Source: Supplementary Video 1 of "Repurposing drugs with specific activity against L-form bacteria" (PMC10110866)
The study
The authors work with L-forms, bacteria that live without a cell wall in osmotically protective medium. They screened a library of approved drugs on walled and L-form Bacillus subtilis, then examined how selected compounds affect L-form cells. Manidipine, a dihydropyridine calcium channel blocker used against high blood pressure, is one of them.

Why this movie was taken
To follow living L-form cells over time in the presence of manidipine, next to a solvent control. The strain is B. subtilis Δ18, a stable L-form with an 18 kbp chromosomal deletion that removes murC, a gene needed to make cell wall precursors. Two panels side by side: left, DMSO only (1%); right, manidipine (25 µM). The frames look like phase contrast, with no fluorescent marker. Cells were grown in a CELLview culture dish at 32 °C. The first frame is 30 min after the compounds were added; 3 min per frame, about 60 frames. No clock, panel label or scale bar is visible in the frames seen, and the scale is not stated.

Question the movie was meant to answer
What do L-form cells do over time with manidipine, compared with DMSO alone?

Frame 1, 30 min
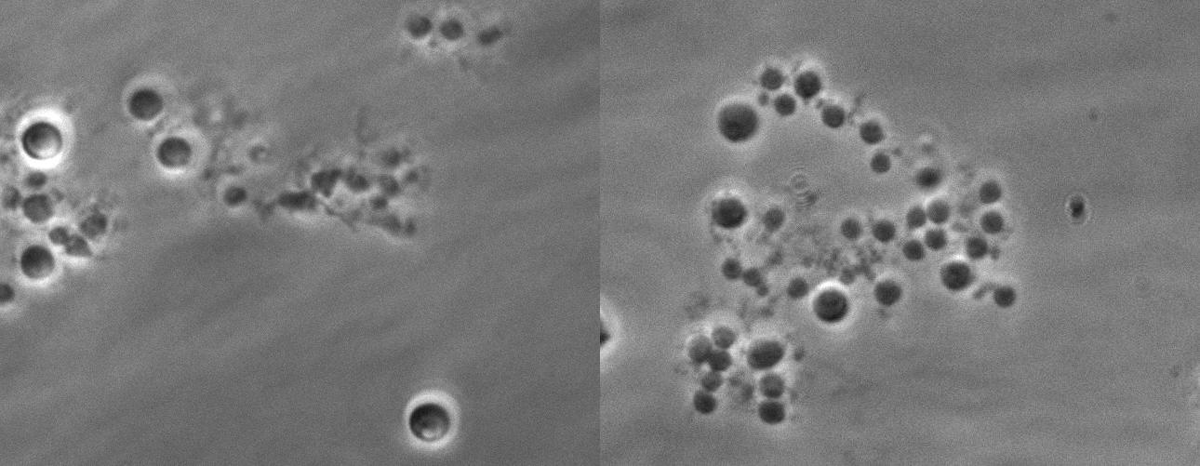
These are bacteria reduced to a membrane around dense cytoplasm. Without murC, B. subtilis Δ18 cannot make the wall precursor lipid II, so nothing rigid sets a rod shape or bears turgor, and the osmotically protective medium keeps the cells from bursting. Work on other B. subtilis L-forms shows that they proliferate without the FtsZ division machinery: membrane synthesis outpaces volume growth, and the surplus surface deforms into blebs, tubes and lobes that pinch off as progeny of uneven size. The experiment asks whether manidipine disturbs this growth or the membrane's integrity. In mammals it blocks L-type calcium channels, but its bacterial target cannot be inferred from that; a lipophilic drug could act on the membrane directly.

After 30 min, most cells in both conditions still hold their cytoplasm, since their bodies remain phase-dark. The DMSO cells include large spheres and a cluster of irregular, connected lobes, as expected of surplus membrane being shaped into progeny. The manidipine cells are mostly smooth separate spheres, with a few touching pairs, short chains and one oval cell; faint material among them may be small vesicles or remnants of lysed cells. The rounder shapes could be an early drug effect or chance sampling, because no pre-drug frame is available.

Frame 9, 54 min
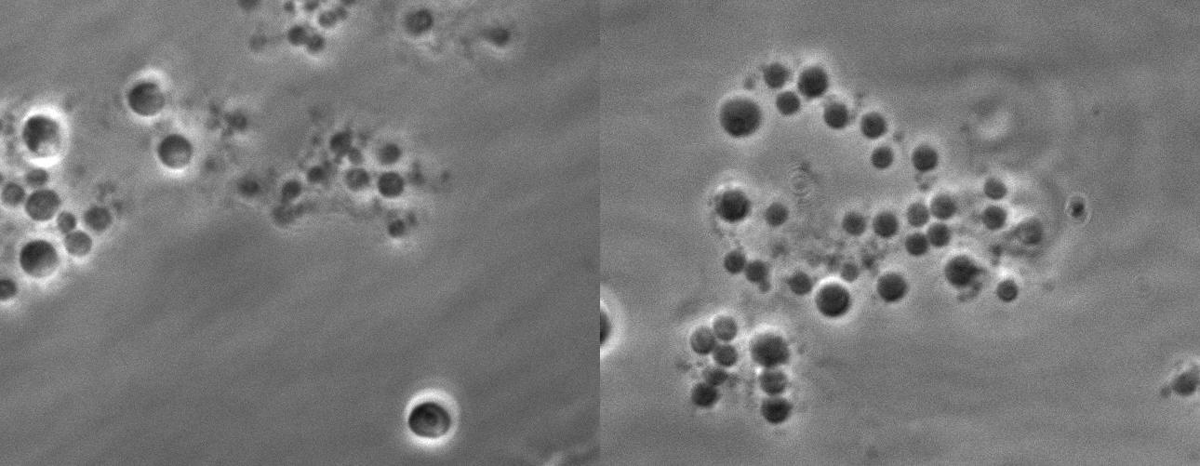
The DMSO L-forms are remodelling their surplus membrane: the cluster of connected lobes keeps bending and rearranging, and by 54 min much of it has become distinct, rounder bodies, some larger than the lobes seen before. This fits tubes and lobes resolving into progeny, although individual scissions cannot be followed and some bodies may have settled into focus. The large isolated spheres keep their shape, so remodelling is uneven even without drug.

Most manidipine cells keep their place and dark cytoplasm, and have therefore not lysed en masse, which argues against rapid, general membrane rupture at this dose. They are growing, though: nearly every cell that can be followed widens, by a median of about 10% in 24 min, or roughly a third more volume if spherical, while two of the largest barely change. The oval cell has become rounder and none forms lobes, as if volume kept pace with surface. One cell at the outer edge of the group shifts, becomes irregular and is pale by 54 min, perhaps losing its contents or lifting out of focus. Irregular material beside a nearby large cell could be an outgrowth or attached debris.

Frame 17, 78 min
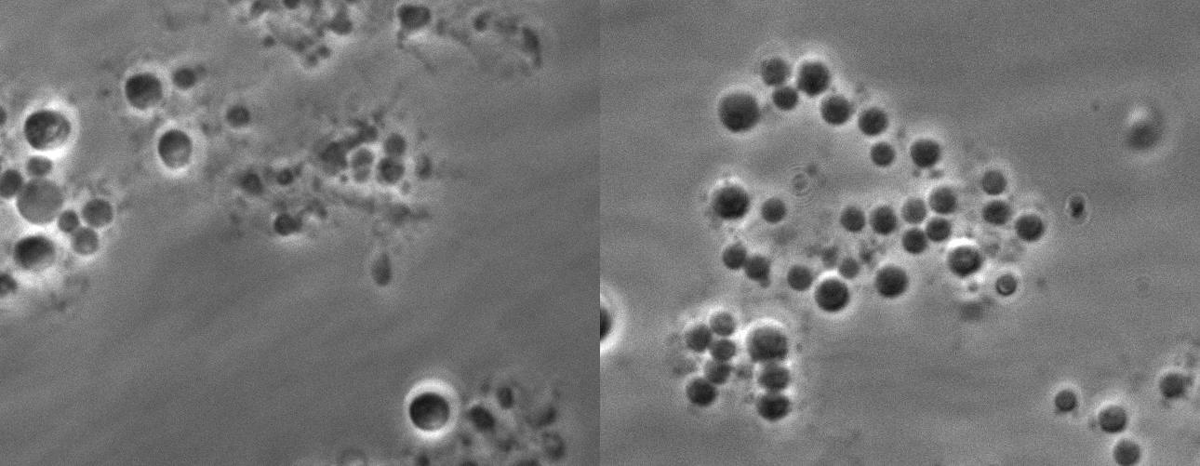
The DMSO L-forms continue to turn surplus membrane into new shapes. The connected cluster keeps reshuffling into small, uneven lobes and strands. A small compact body stands clear of its lower edge by 66 min and stretches into a teardrop by 78 min, so the taper arose after it had left and probably marks a new deformation. Bodies near the upper edge have also become elongated and irregular. One large sphere in the left-hand group suddenly widens between 57 and 60 min, almost doubling its projected area by way of an oval, then rounds and pales and keeps that width; swelling with diluted cytoplasm is likely, but flattening or fusion is possible. The cluster beside the isolated large cell drifted in, so it is not new growth.

Most manidipine cells stay round and dark while they keep growing: the median diameter is now about a fifth above that at 30 min, close to 1.8 times the volume. Growth without lobes or buds points to a block in shape change rather than in growth. The outer cell I suspected of losing its contents was dark and sharp again by 57 min, so it had probably only been out of focus. Its large neighbour has mobile small bodies around it and an intermittently pale interior, perhaps from internal vesicles or tilting out of focus. The lower-right cells arrived from elsewhere.

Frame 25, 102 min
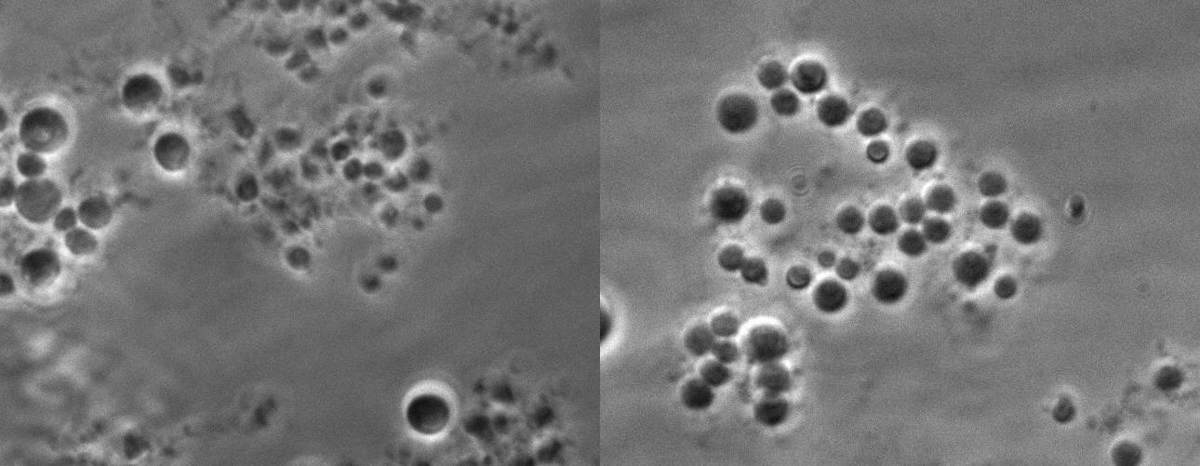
The DMSO L-forms are now clearly dividing surplus membrane into progeny. The teardrop body becomes irregular by 87 min, two-lobed by 93 min and two nearly separate bodies by 102 min, consistent with scission without a division ring, though a thin tether may remain. The connected cluster spreads and contains many more small, uneven round bodies, so growth and fragmentation probably both contribute, with some cells settling into focus. Strand-like material near the lower edge appears by 87 min and may have drifted in.

The manidipine cells enlarge but do not divide: the median diameter is now about 25% above that at 30 min, roughly twice the volume, yet outlines stay round. Individual cells turn pale-centred at different times: one in the upper group by 84 min, then two smaller cells from about 96 min. The upper cell darkens again, as does the large cell noted earlier, favouring a focus shift over irreversible cytoplasm loss. One lower-right cell is different. It pales inside a dark rim at 81 min, and by 84 min only a faint disc of about the same width and scattered material remain beside sharp neighbours, so it probably lysed. Division is thus blocked while growth continues, with sporadic membrane failure.

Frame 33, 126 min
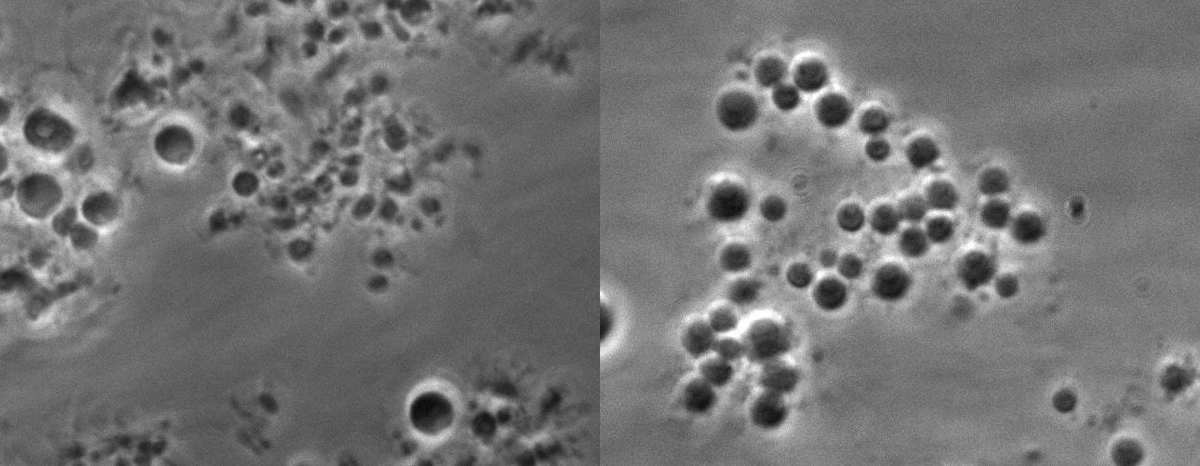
In DMSO, remodelling has now reached the large L-forms that had stayed spherical. The upper large sphere becomes oval by 111 min, collapses into an elongated, ragged mass by 114 min, and is an angular body among small ones by 126 min. The lowest large cell of the left-hand group turns angular from 105 min and ends as irregular, strand-like material. Stored surplus membrane probably lets a sphere deform abruptly into lobes and tubes, although partial lysis could also leave such remnants. A neighbouring sphere holds pale internal compartments, perhaps inward-folded surplus membrane, and is oval by 126 min. The two bodies from the teardrop now look separate, which strengthens the case for scission.

Manidipine cells remain round and keep enlarging, without comparable outgrowth: the median diameter is about 30% above that at 30 min, more than twice the volume. Two of the largest cells have not widened, so blur alone does not explain the rest. The two small pale-centred cells have darkened again, so I withdraw them as candidate membrane failures; focus shifts are likelier. One cell of a touching pair moves away by 114 min and blurs, which looks like separation of neighbours, not division.

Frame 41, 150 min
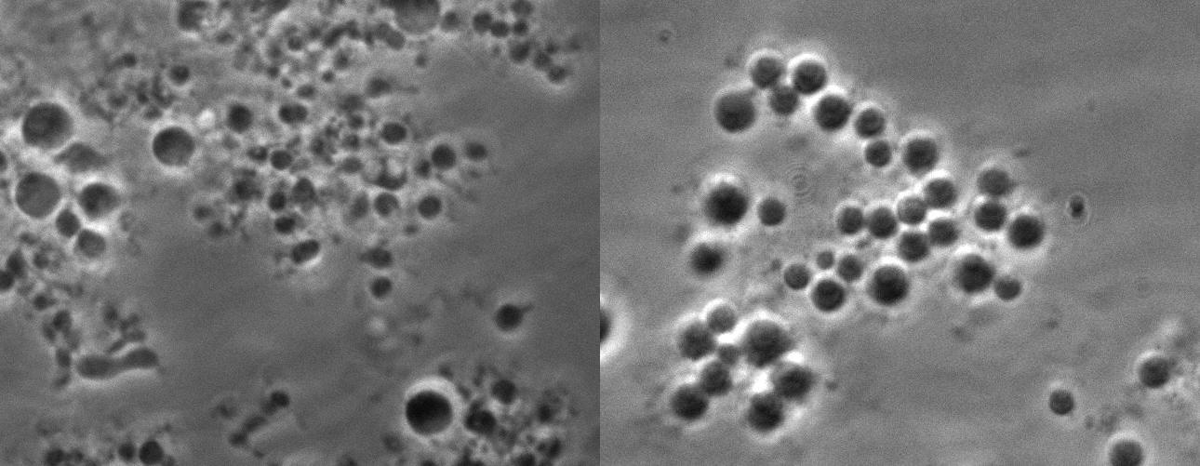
The DMSO L-forms keep converting surplus membrane into progeny. Below the left-hand group, where the lowest large cell had become strand-like, a round dark body is visible at 138 min and a flattened one at 141 min. A long, knobbly tube arches beside it at 144 min and is replaced by a scatter of small dark bodies at 147 min, probably by pinching along its length; the parent body is itself a bent tube with constrictions by 150 min. If this is one cell, it went from sphere to tube in about 12 min. The small bodies stay dark, which weakens my lysis alternative. The upper angular body has given way to scattered small bodies. Many bodies in the central cluster look larger and rounder, consistent with progeny growing. The oval cell has rounded and widened slightly while its pale compartment faded; internal membrane may have rejoined the surface, or simply left focus.

Manidipine cells keep their dark cytoplasm and go on enlarging: the median diameter is nearly 40% above that at 30 min, about 2.6 times the volume. Two lower-left cells show a blunt corner that does not extend into a tube. One cell at the left edge shifts and its blurred neighbour disappears between 147 and 150 min, probably by detachment, though lysis is possible. Growth without division persists without widespread loss of contents.

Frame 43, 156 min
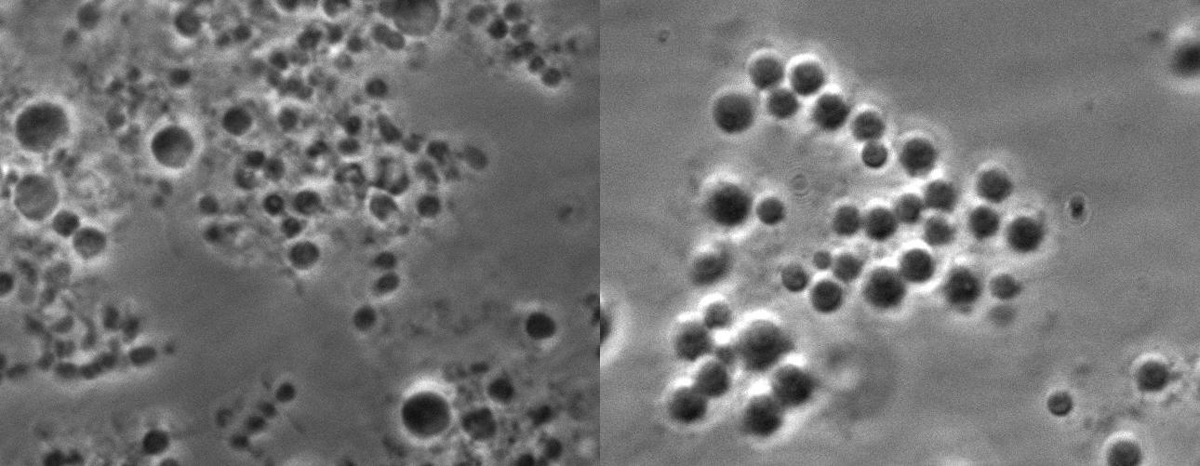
The DMSO L-forms are now breaking a tube into a string of progeny. The bent, constricted tube below the left-hand group becomes a row of about four small rounded bodies by 153 min. At 156 min the end one lies apart while the others look joined again in a lobed strand, so thin necks probably still link them. Narrow membrane tubes lower their surface energy by pinching into beads, probably the physical basis of division here without a division ring; in Listeria L-forms, too, pearled vesicles stay transiently linked to the mother cell (PMC5123018). Higher in that group, a large dark cell and its angular neighbour vanish between 150 and 153 min, leaving pale, granular, vesicle-like material. This could be abrupt fragmentation, but the lost density makes lysis at least as likely, so not all remodelling ends in viable progeny.

Manidipine cells still do not bud, and 6 min is too short to show further growth. One central cell moves until it touches a large neighbour without merging. A left-hand cell turns pale and irregular by 153 min and stays so at 156 min: possible loss of contents, though earlier pale cells recovered, so defocus remains plausible.

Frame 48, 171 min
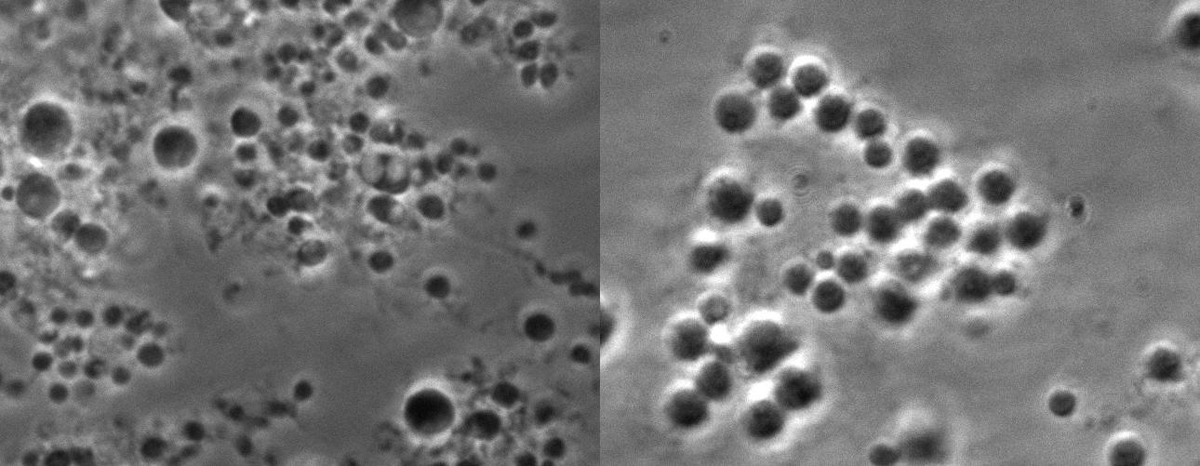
The DMSO L-forms are finishing another round of progeny formation. Below the left-hand group, the tangle of lobes and strands resolves between about 162 and 168 min into roughly a dozen round, dark bodies, some clearly spaced. Rounding is what surface tension would do once tubes have pinched, and the retained density suggests intact cytoplasm, though settling into focus may sharpen them. Below the central cluster, the two bodies from the teardrop roll past each other and then part between 165 and 171 min, so no tight tether holds them: the best evidence yet for completed scission. A beaded filament enters from the right edge at 159 min; it probably drifted in, but its bodies on thin connections suggest that tethers can persist elsewhere. In the central cluster, a wide body shows pale internal compartments, perhaps enclosed vesicles.

Manidipine cells still do not bud; they may go on widening, but bright halos now make their edges less certain. The left-hand cell I suspected of losing contents is dark by 159 min, so I withdraw that. The central cell that touched its neighbour turns pale-centred, darkens at 165 min, then ends pale and granular, while a lower cell pales and recovers. Lifting or tilting remains likelier than lysis.

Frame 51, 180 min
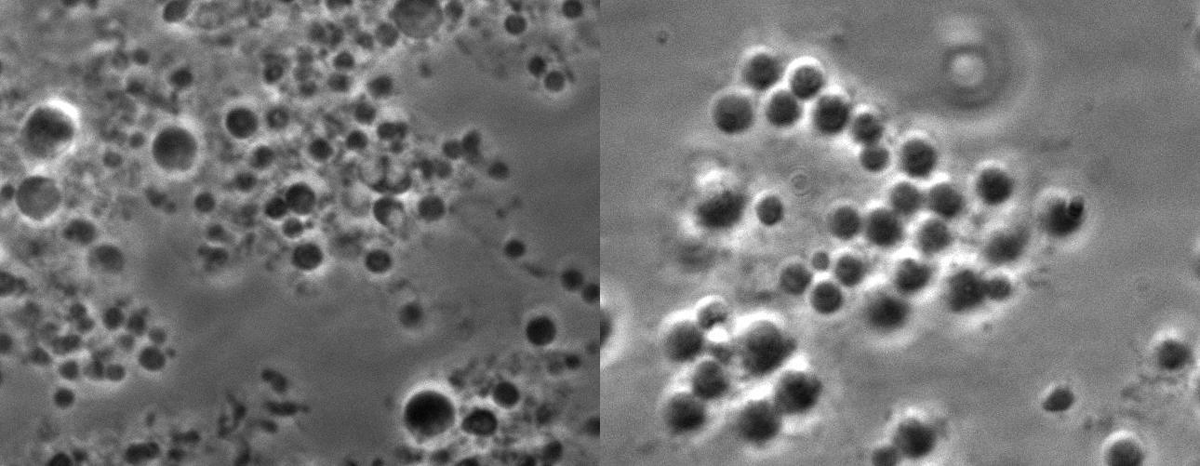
The DMSO L-forms carry membrane-bounded space inside their cytoplasm as well as shedding membrane into progeny. In the central cluster, the wide body blurs briefly but keeps a rounded outline to 180 min, with pale compartments above a dark crescent along its lower margin. A smaller cell just below it shows the same arrangement. Enclosed vesicles probably push the dense cytoplasm aside. In Listeria L-forms, internal vesicles can receive cytoplasm and become viable progeny (PMC5123018); nothing here shows that these do. The dozen round progeny below the left-hand group mostly persist and stay dark, supporting intact cytoplasm. Short irregular filaments near the lower edge seem to drift in.

The manidipine cells remain non-proliferating. The central cell that had turned granular is dark again by 177 min, so it had probably lifted or tilted rather than lysed. The outermost cell leaves its neighbour and reaches a small stationary body by 180 min; their contact is an encounter, not budding. A cell on the left turns partly pale, darkens, then disappears by 180 min, leaving faint material: detachment or lysis. Cells thus remain only loosely attached.

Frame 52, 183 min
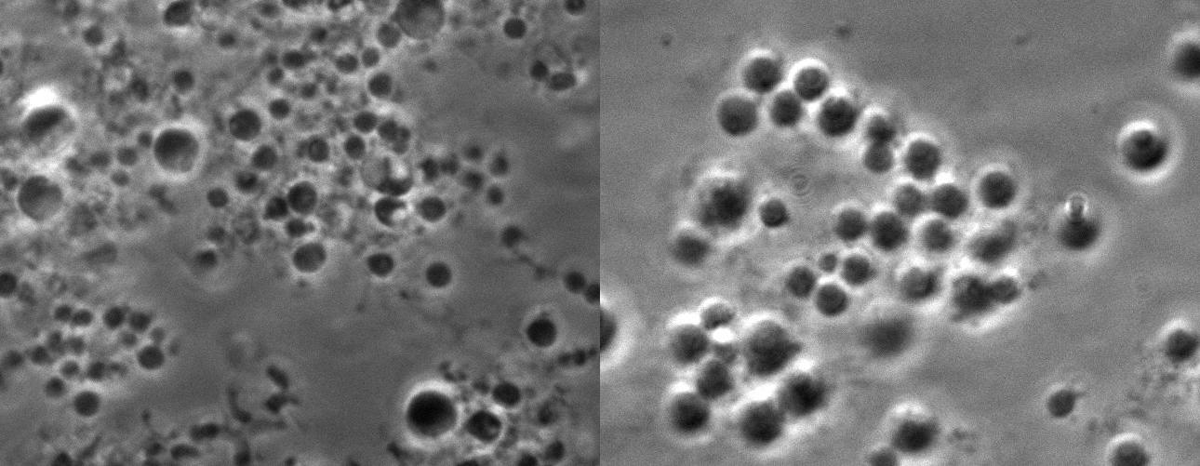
The manidipine L-forms are holding their contents while their attachment to the surface stays loose. A round, dark cell now occupies the left-hand spot where one seemed lost at 180 min, so I withdraw that as possible lysis or permanent loss; it most likely lifted out of focus and settled back. One cell at the lower edge of the central group shifts away and blurs, as if detaching. Two dark cells appear to the right within a single interval, too fast for growth, so they drifted in. The outermost cell keeps its small neighbour, now bright-ringed and probably at another height. None of these cells buds.

In DMSO, the round progeny below the left-hand group persist. The wide body in the central cluster keeps its outline and pale compartments, and the smaller cell beneath it keeps its crescent, as lasting internal vesicles would. A pale cell left of that cluster fades to flattened, faint material, possibly lysis or defocus.

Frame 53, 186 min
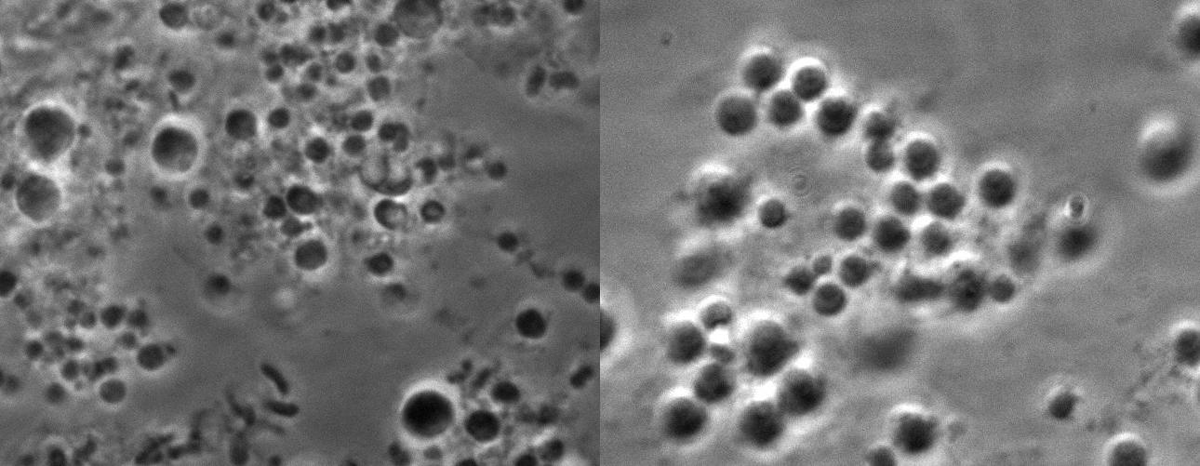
The manidipine L-forms are moving on and off the surface without producing progeny. The outermost cell, which overlapped the small bright-ringed body at 183 min, now has a clear gap from it while that body has stayed put, supporting a passing encounter rather than budding. The large cell beyond it shifts and blurs. Two more, at the right and left margins of the main group, turn pale and indistinct as they shift. Given earlier recoveries, lifting or tilting is likelier than lysis, though one frame cannot exclude loss of contents. Most other cells keep a rounded shape and dark cytoplasm, so the block to division persists without mass lysis.

In DMSO, the small progeny below the left-hand group stay dark, and one at the lower edge seems to have shifted relative to its neighbours, as a freed cell could. The wide central body keeps its pale compartments but now has a scalloped lower margin, perhaps from enclosed vesicles pressing on its membrane. A dark cell below that cluster is replaced by a blurred body nearby, so it probably moved and lifted rather than lysed.

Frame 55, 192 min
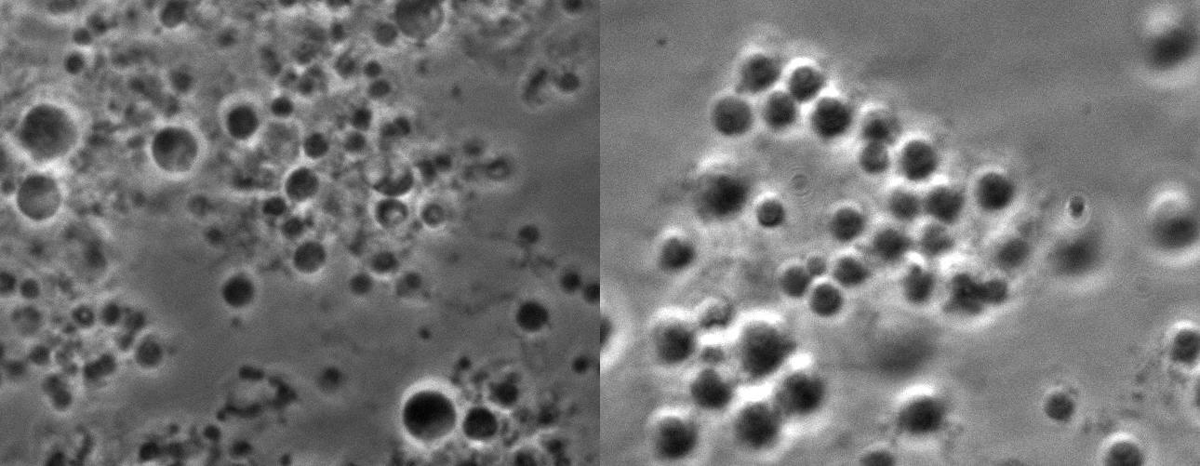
The DMSO L-forms keep reshaping and moving as separate units. Near the lower edge, smooth, short filaments become a knobbly strand by 189 min and a loop of small beads by 192 min. This fits tension beading a narrow membrane tube, although coiling or newly drifting material could look alike. Some progeny below the left-hand group now form irregular doublets, perhaps an early second round of remodelling or just contact. The wide central body keeps its rounded outline: its pale compartments are clear at 189 min and less so at 192 min, while the dark crescent beneath them stays, as tilting of a vesicle-filled cell would give. A pale, granular disc beside that cluster could be a lysed cell or one out of focus.

With manidipine, the pale left-margin cell becomes round and dark again, and the right-margin cell partly recovers, so both had probably lifted or tilted. An elongated body at the central group's lower edge becomes pale-centred, then compact and dark. The cell below stays blurred. No outgrowth appears: cells move, but division remains blocked.

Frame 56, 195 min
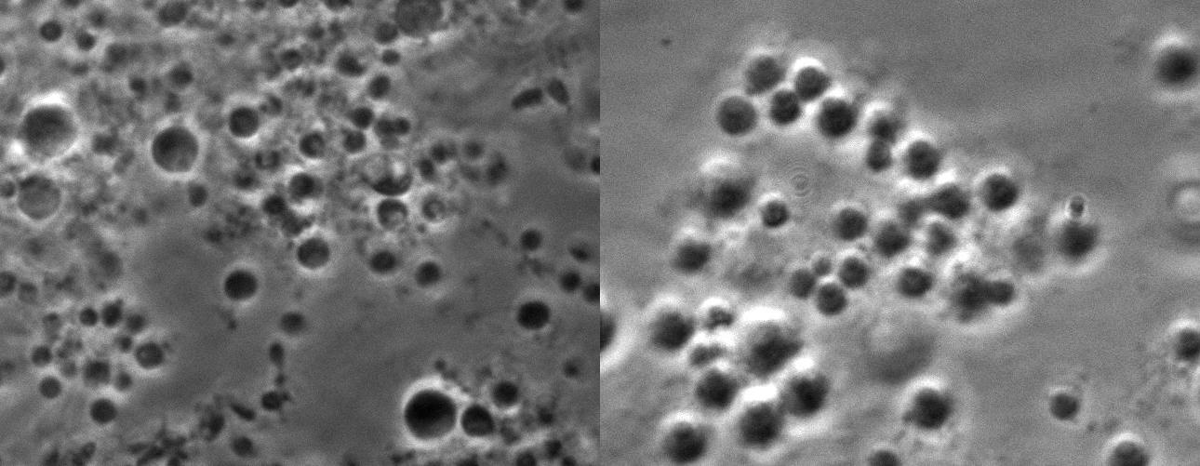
In DMSO, the progeny below the left-hand group are coming apart as independent cells. The irregular doublets have given way to mostly separate, round, dark bodies with wider gaps. That suits either a finished second scission or neighbours drifting out of contact, and one 3 min step cannot separate these. The beaded loop near the lower edge is now a short upright strand with a dark body at its end, so it is loose and turning, and its beading is weaker evidence of local pinching. The lower large sphere of the left-hand group, the one that widened abruptly near 60 min, looks granular but has kept the same width and low density ever since, so it has probably stopped growing after that swelling.

With manidipine, the blurred outermost cell is sharp and dark again and back against the small body, so it had not lysed. The right-margin cell has paled again, and the large cell beyond becomes a faint ring, probably lifting. A small body between the lower-left large cells now looks two-lobed; this could be budding, but contact or tilting is as likely. Most cells remain unchanged in size over this short step.

